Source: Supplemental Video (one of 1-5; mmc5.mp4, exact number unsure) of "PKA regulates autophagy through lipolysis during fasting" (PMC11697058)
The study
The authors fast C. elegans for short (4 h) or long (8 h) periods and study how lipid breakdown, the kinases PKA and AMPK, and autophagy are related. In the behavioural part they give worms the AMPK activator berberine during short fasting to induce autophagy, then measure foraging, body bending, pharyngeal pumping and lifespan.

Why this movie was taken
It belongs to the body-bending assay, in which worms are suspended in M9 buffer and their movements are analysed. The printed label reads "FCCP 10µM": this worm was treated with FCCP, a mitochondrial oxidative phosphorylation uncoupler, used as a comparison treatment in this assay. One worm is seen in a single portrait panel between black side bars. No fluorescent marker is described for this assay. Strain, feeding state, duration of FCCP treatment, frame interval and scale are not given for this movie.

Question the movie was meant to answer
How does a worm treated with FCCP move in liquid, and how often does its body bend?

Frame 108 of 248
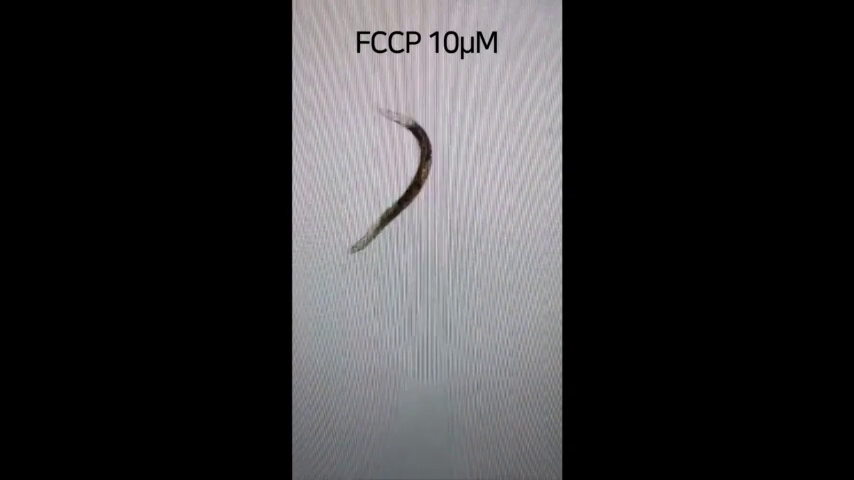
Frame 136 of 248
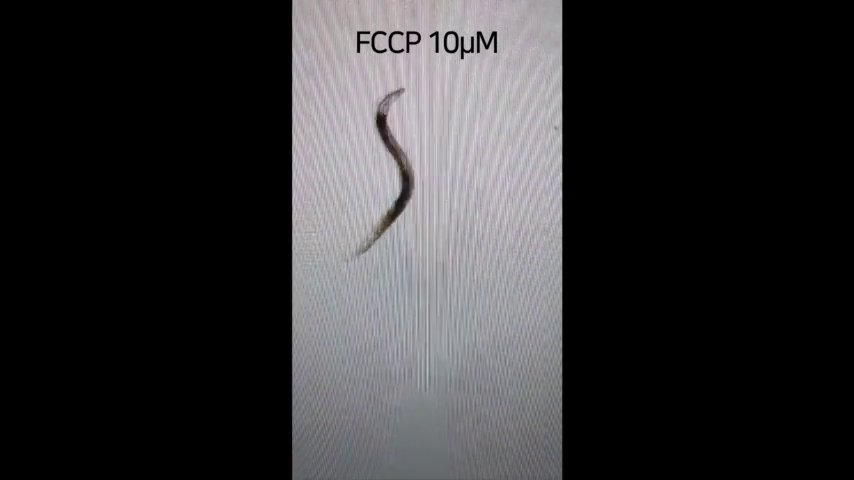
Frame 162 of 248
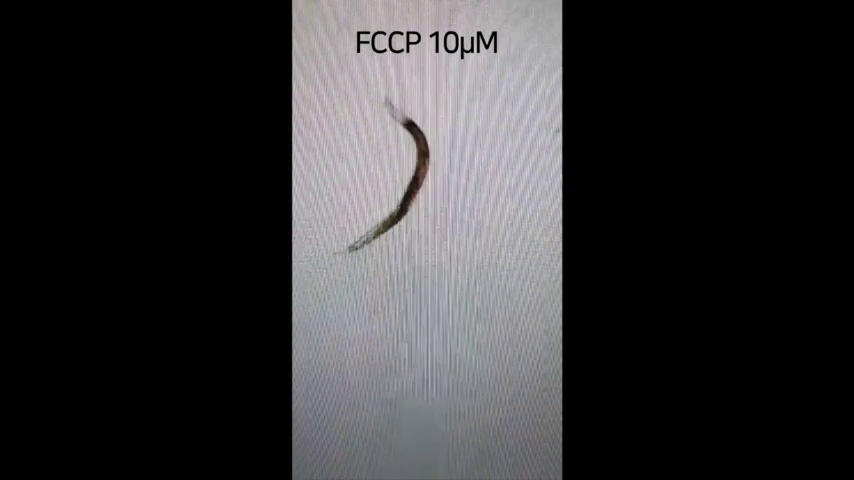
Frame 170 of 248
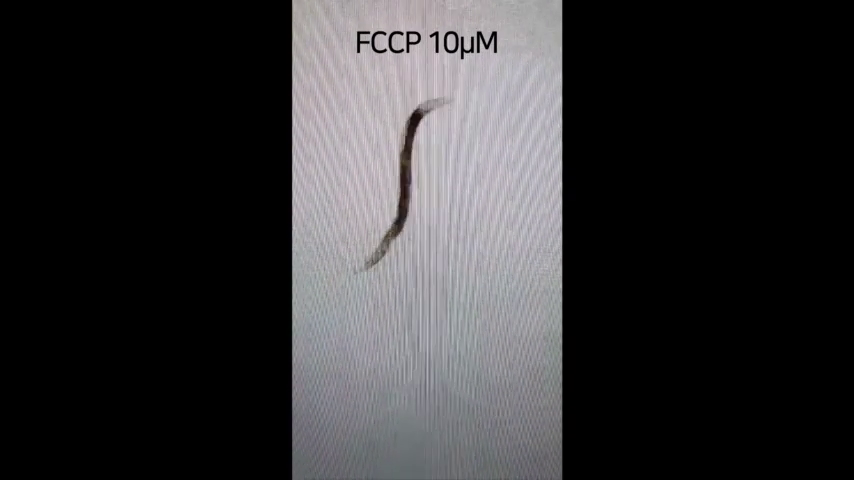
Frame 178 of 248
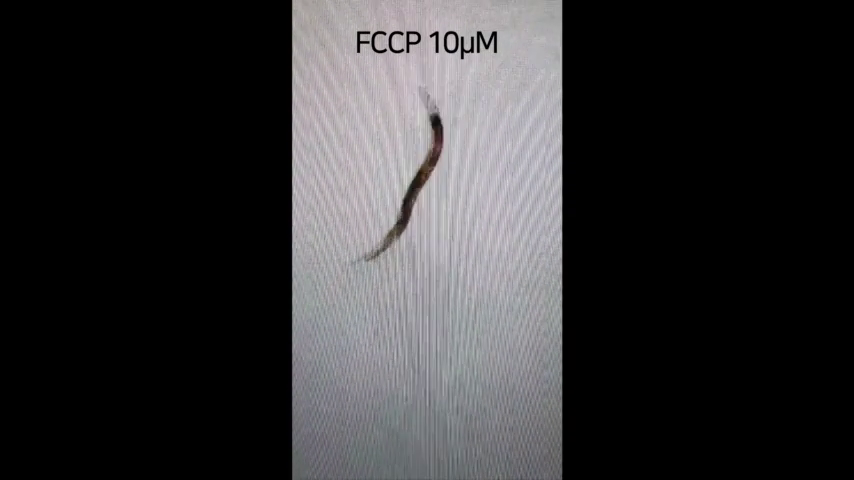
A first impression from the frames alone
The neck alternates but the trunk keeps returning to one side. Seen: between successive same-side Cs the head and neck bend clearly the other way (136-140, 154, 170, 196, 217, 230), yet no full opposite trunk C forms. Established: head and trunk have separate motor neurons, and B-type neurons relay bends backward by stretch feedback. Inference: the asymmetry arises behind the neck, through weak relay, unequal dorsal-ventral drive or steering. General energy shortage should weaken both sides and would not predict one-sided loss.

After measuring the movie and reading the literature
Front half swims, rear half holds a bend
In the single worm filmed after a drug that uncouples mitochondria, bends keep alternating behind the head but fade out near mid-body, while the rear half stays bent to one side for most of the second half of the movie.

This rests on one FCCP worm. No second FCCP movie exists in the set, so neither repeatability nor the drug's role can be tested here.

A swimming worm normally sends each bend from head to tail, alternating sides. The first reader saw that this worm's head swings both ways while the trunk keeps returning to the same C. Curvature maps partly bear this out. The front half keeps a rhythm; behind mid-body it fades. From frame 136, oscillation at 21-34% of body length is slightly larger than in the control worm, but beyond 60% it is 36-44% of control. The rear (55-90%) leans to one side in 94% of frames 105-245 and stays there for up to 148 frames in a row, against 8-14 frames in four of four other worms. The berberine worm is as slow yet carries full waves to its tail, so slowness alone is not the reason.

Several measurements narrow the claim. The front trunk does cross to the other side in five of five late cycles, twice as deeply as control bends. Its bias is only moderately greater than in the berberine worm (0.24 against 0.14), and its longest one-sided run is the single long-held C. Before frame 105 both sides are used, and the front amplitude at 34% was then below control. The rear still moves at times, and amplitude falls tailward in control worms too. The map suggests a held bend moving slowly tailward, but the track jumps, and a same-side tail bend was already present, so this is not established.

The most likely reading is that bends fail to be relayed past mid-body and the rear holds a slowly changing bend, so that the repeated C is an alternating front rhythm on top of an offset. This pattern is seen; its cause is untested. The first reader's site, behind the neck, fits. The argument that energy shortage cannot be one-sided does not follow, since a rear slow to relax could keep the last bend. Unequal dorsal-ventral drive, sticking (this worm's centroid moved least of five) and a turn remain possible.

The paper reports only a lower bend count with FCCP (Fig. 6D). Head-active, tail-still swimming and side preference are standard CeleST measures (PMC4102393); separated head and tail rhythms (PMC5780042) and bias with wave failure (PMC6173582) are known under optogenetic block. What is left as new is the two traits together in one FCCP worm. The practical point is that bend counts in such a worm depend on which body part is scored.

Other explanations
1. Unequal dorsal-ventral drive in the trunk (about 18%). For: late offset of -1.6 to -1.8 at 34-48% of length; AS motor-neuron hyperpolarisation gives ventral bias and blocks the wave (PMC6173582). Against: frames 1-104 bend both ways, and rear amplitude was already low then (1.43/0.98/1.22).
2. Rear stuck or mechanically loaded (about 12%). For: smallest centroid path of five worms (0.33 body length against 0.60-2.11) and net drift 0.11. Against: the tail shifts and curls in the lab frame; control and DR worms also have small net drift (0.20-0.21).
3. Turning or steering unrelated to the drug (about 11%). For: one deep C held around frames 105-132 accounts for the longest trunk run. Against: 0 of 4 other worms held the rear beyond 14 frames, and rear amplitude was low before that turn. One worm each cannot exclude it.
4. Body roll or a bend hidden out of plane (about 3%). For: head looks foreshortened at frames 230-231. Against: late apparent length is steady (median 209 px, 5-95% range 193-217).
5. Tracking or video artefact (about 1%). Against: the same method recovers full alternating waves in 4 of 4 other movies.

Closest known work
PMC4102393 (CeleST; opened, passages): nearest. It defines attenuation (100% means the head is active but the tail does not move) and asymmetry (preference for one side), and reports that asymmetry rises with age while attenuation changes little. Same: both traits. What is left: their joint appearance in one FCCP-treated worm.
PMC5780042 (opened, passages): blocking neck or mid-body separates head and tail rhythms; summarises the B-neuron proprioceptive relay. Different: there the tail keeps beating.
PMC6173582 (opened, passages): AS motor-neuron hyperpolarisation gives ventral bias and blocks the wave. Different cause; rear-only loss not described in the passages read.
PMC7986531 (opened, passages): loss of inhibition lowers undulation frequency; rear-only loss not described in the passages read.
PMC9698188 and PMC8560089: openings only, not opened; neither opening describes this.

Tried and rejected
Rejected: gross segmentation error (outlines checked; alternating waves recovered in 4 of 4 other movies). Rejected: slowness alone (Hyper worm). Rejected: absence of the opposite front-trunk bend (5 of 5 late cycles cross to the other side). Withdrawn: a firm speed for a creeping bend, because the track is uneven and a tail bend pre-existed. Failed: first segmentation ran out of memory, first skeleton script gave no output, no frame-rate metadata. Tracking had 15 short-length frames in DR and 4 in Hyper, which were bridged by interpolation or left out. In Control and Hyper the first-labelled head end was flipped because waves ran from the other end; reverse swimming would look the same.

